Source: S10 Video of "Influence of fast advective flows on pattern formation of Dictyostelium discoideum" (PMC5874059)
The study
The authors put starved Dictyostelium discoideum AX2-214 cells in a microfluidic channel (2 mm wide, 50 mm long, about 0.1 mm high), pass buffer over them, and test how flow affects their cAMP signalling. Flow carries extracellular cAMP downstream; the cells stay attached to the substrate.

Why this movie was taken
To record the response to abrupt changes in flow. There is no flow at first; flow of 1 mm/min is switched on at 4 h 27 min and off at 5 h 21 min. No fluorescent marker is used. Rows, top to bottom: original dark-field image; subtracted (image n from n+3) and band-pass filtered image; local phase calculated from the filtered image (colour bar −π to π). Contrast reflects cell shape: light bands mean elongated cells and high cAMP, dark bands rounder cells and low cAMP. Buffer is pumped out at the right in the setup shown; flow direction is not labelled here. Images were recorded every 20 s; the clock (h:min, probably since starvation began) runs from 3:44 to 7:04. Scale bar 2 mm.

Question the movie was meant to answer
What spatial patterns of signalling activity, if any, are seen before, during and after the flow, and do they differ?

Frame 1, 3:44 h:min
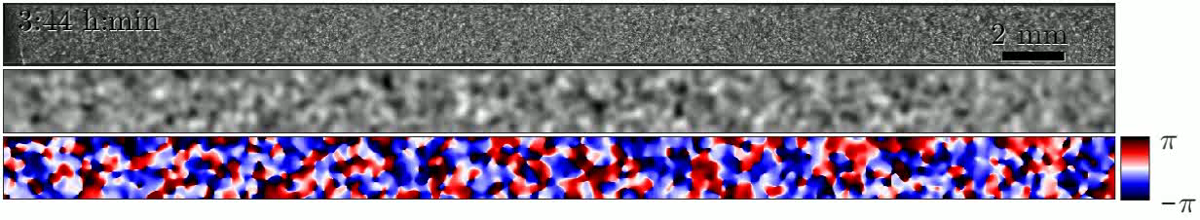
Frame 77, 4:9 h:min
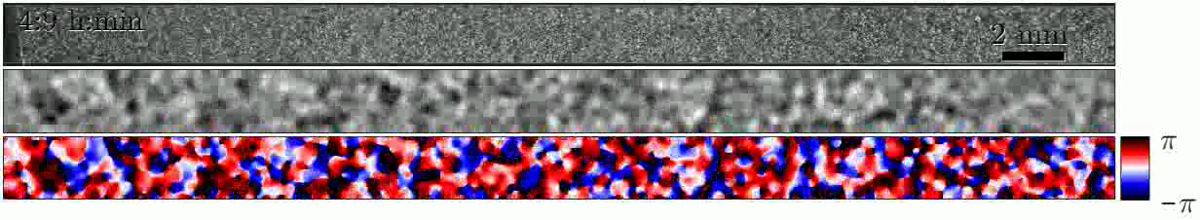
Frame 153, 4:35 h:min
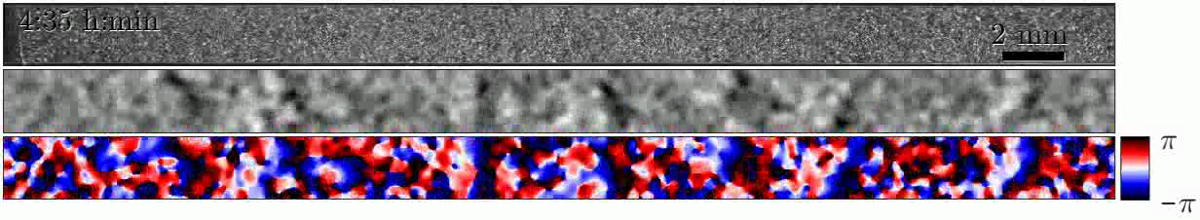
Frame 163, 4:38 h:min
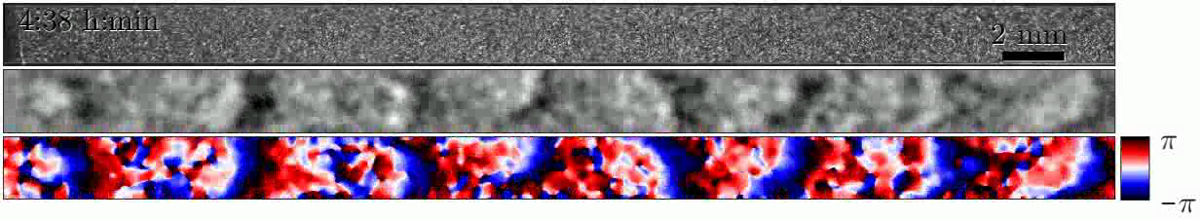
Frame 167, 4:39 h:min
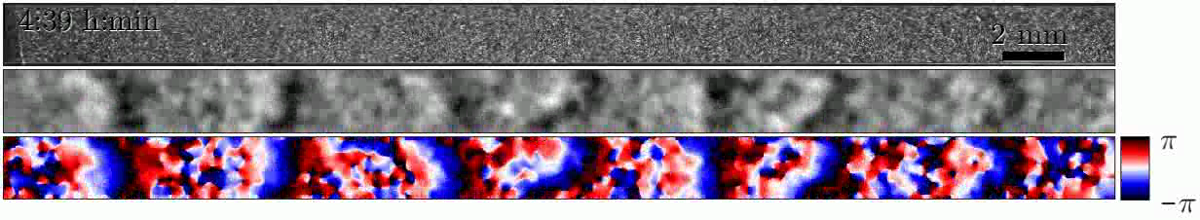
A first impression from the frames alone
One upstream region may act as a pacemaker throughout, masked rather than created by the flow. Seen: the notes place a probable two-way source about 3 mm from the upstream end before flow (about 4:09). New fronts first form within the upstream 2-5 mm during flow (4:44-5:11). A two-way source about 4 mm from that end appears after about 6:00. Inference: these may be the same cells. Flow would hide the upstream-directed half of each wave, and after flow the site would have to outpace waves entering from the inlet before it shows itself. If so, pacemaker identity survives about an hour of cAMP washout, pointing to a lasting cell property such as density, developmental lead or low phosphodiesterase. Caveats: the early source is weak, the positions differ by about 1 mm, and a source beyond view could launch the waves seen during flow.

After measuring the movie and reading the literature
Wave source after flow is a different spot
In one channel of slime mould cells, the source of two-way signalling waves seen near the upstream end after a spell of flow sat about 1.2 mm from, and on the opposite side of the channel to, the source seen before it, so one fixed pacemaker is unlikely, though a source that moved cannot be ruled out.

The proposal was that one group of cells, 2.5-5 mm from the upstream end, paces the channel before, during and after flow, and that flow only hides it. Three tests matter: do the origins coincide in two dimensions, do the flow waves start there, and does the site keep firing after flow stops? The third could not be decided. Whether the same cells are involved cannot be tested here at all.

Both two-way sources are real. Before flow, waves diverge from about 2.9 mm every 8.9 min; after flow, from about 3.7 mm every 5.5 min. Along the channel these are close; across it they are not. Expanding-ring fits put the early source at (3.1, 1.6-1.7 mm from the top) and the late one at (3.7, 0.6), with errors of 0.1-0.2 mm; 8 of 8 artificial rings were recovered. Without choosing waves, 4 of 4 early intervals favour the early site and 8 of 8 late intervals the late site. Against this, one early wave fits the top wall, as does 1 of 7 leave-one-out fits.

During flow no upstream-going waves are visible. Of 5 fronts, 2 clearly trace to within 1 mm of the visible end, above a reversed-slope control; 2 are marginal and 1 is not traceable. For those 3, an origin near the site is not excluded. The wall that fires first changes (2 flat, 2 top, 2 bottom), which a single fixed point does not readily explain.

For half an hour after flow-off only downstream waves are apparent, and upstream-going power is 4-5 times lower than before flow. I cannot call the early site silent: artificial rings added there barely changed the direction measure, and a source entrained by inlet waves would look the same.

In the no-flow movie S1, one centre held to 0.3 mm but two of three fitted centres shifted 1.4-1.9 mm. So one moving source stays possible, at about 15%; one fixed source is at about 5%.

Why the late centre arose is untested. Takeover by a faster centre fits the periods; density at the site could not be counted. The source paper plots this experiment in Fig 10, shows snapshots in Fig 11, and calls the post-flow centres new. My fits, from one channel, agree with that and add only the position comparison. None of the other four movies opened has sources before flow and then flow switched fully off, so repetition is untested.

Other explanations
1) Same fixed cells pace throughout (about 5%): for, similar 1D position, and a source entrained by inlet waves in the gap would look silent. Against, 2D sites differ (12 of 12 chunks sort by period) and 2 of 5 flow fronts start upstream.
2) Same centre that wandered (spiral core or moving cluster), about 15%: for, 2 of 3 S1 centres shift over 1 mm, and the late source itself moves from 3.7 to 4.5 mm in the 1D measure. Against, reduced upstream-going power in the gap, no two-way source for 30 min, and a stable 2D position afterwards.
3) Cannot separate 1, 2 and the best explanation, or another cause (about 5%).
Side questions, compatible with the best explanation: an upstream predisposition to form centres (density or inlet distance), untested; and chance, since five pre-flow sources in 36 mm give roughly 25% odds that a later source lies within 0.9 mm of one in 1D (estimate).

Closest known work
PMC5874059 (source; passages and figures opened) is nearest: same experiment, same space-time plot, and it calls the post-flow centres new. Left as new: only the 2D position comparison (n = 1 channel), which agrees with its wording.
PMC6408547 (opened, passages): model in which centres sit at density peaks and faster centres take over slower ones; no flow on/off test.
PMC10027319 (opened, passages): without flow, wave frequency rises with time as spiral rotation speeds up; a possible reason for the 8.9 to 5.5 min change, not tested here.
PMC2699541, PMC4643012 (abstract openings only): spiral patterns linked to cell properties; no flow mentioned in the openings seen.

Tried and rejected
1D apex pairing of limbs: ambiguous. Direction bias as proof of silence after flow-off: rejected, injected rings barely change it. 2D score in the gap: confounded by planar inlet fronts; its best fit (4.35, 1.5) is unstable on leave-one-out. Random-start null for tracking: contaminated by real fronts, replaced by reversed slope. Onset tracker failed on S12 (median 9.5 mm though fronts are visible) but worked on S2 (median 0.5 mm, 13 fronts). Brightness as density: limited by illumination and clock. Single-wave fits at 352-368 min are mixed with inlet waves. S1 fits may switch between neighbouring sources.

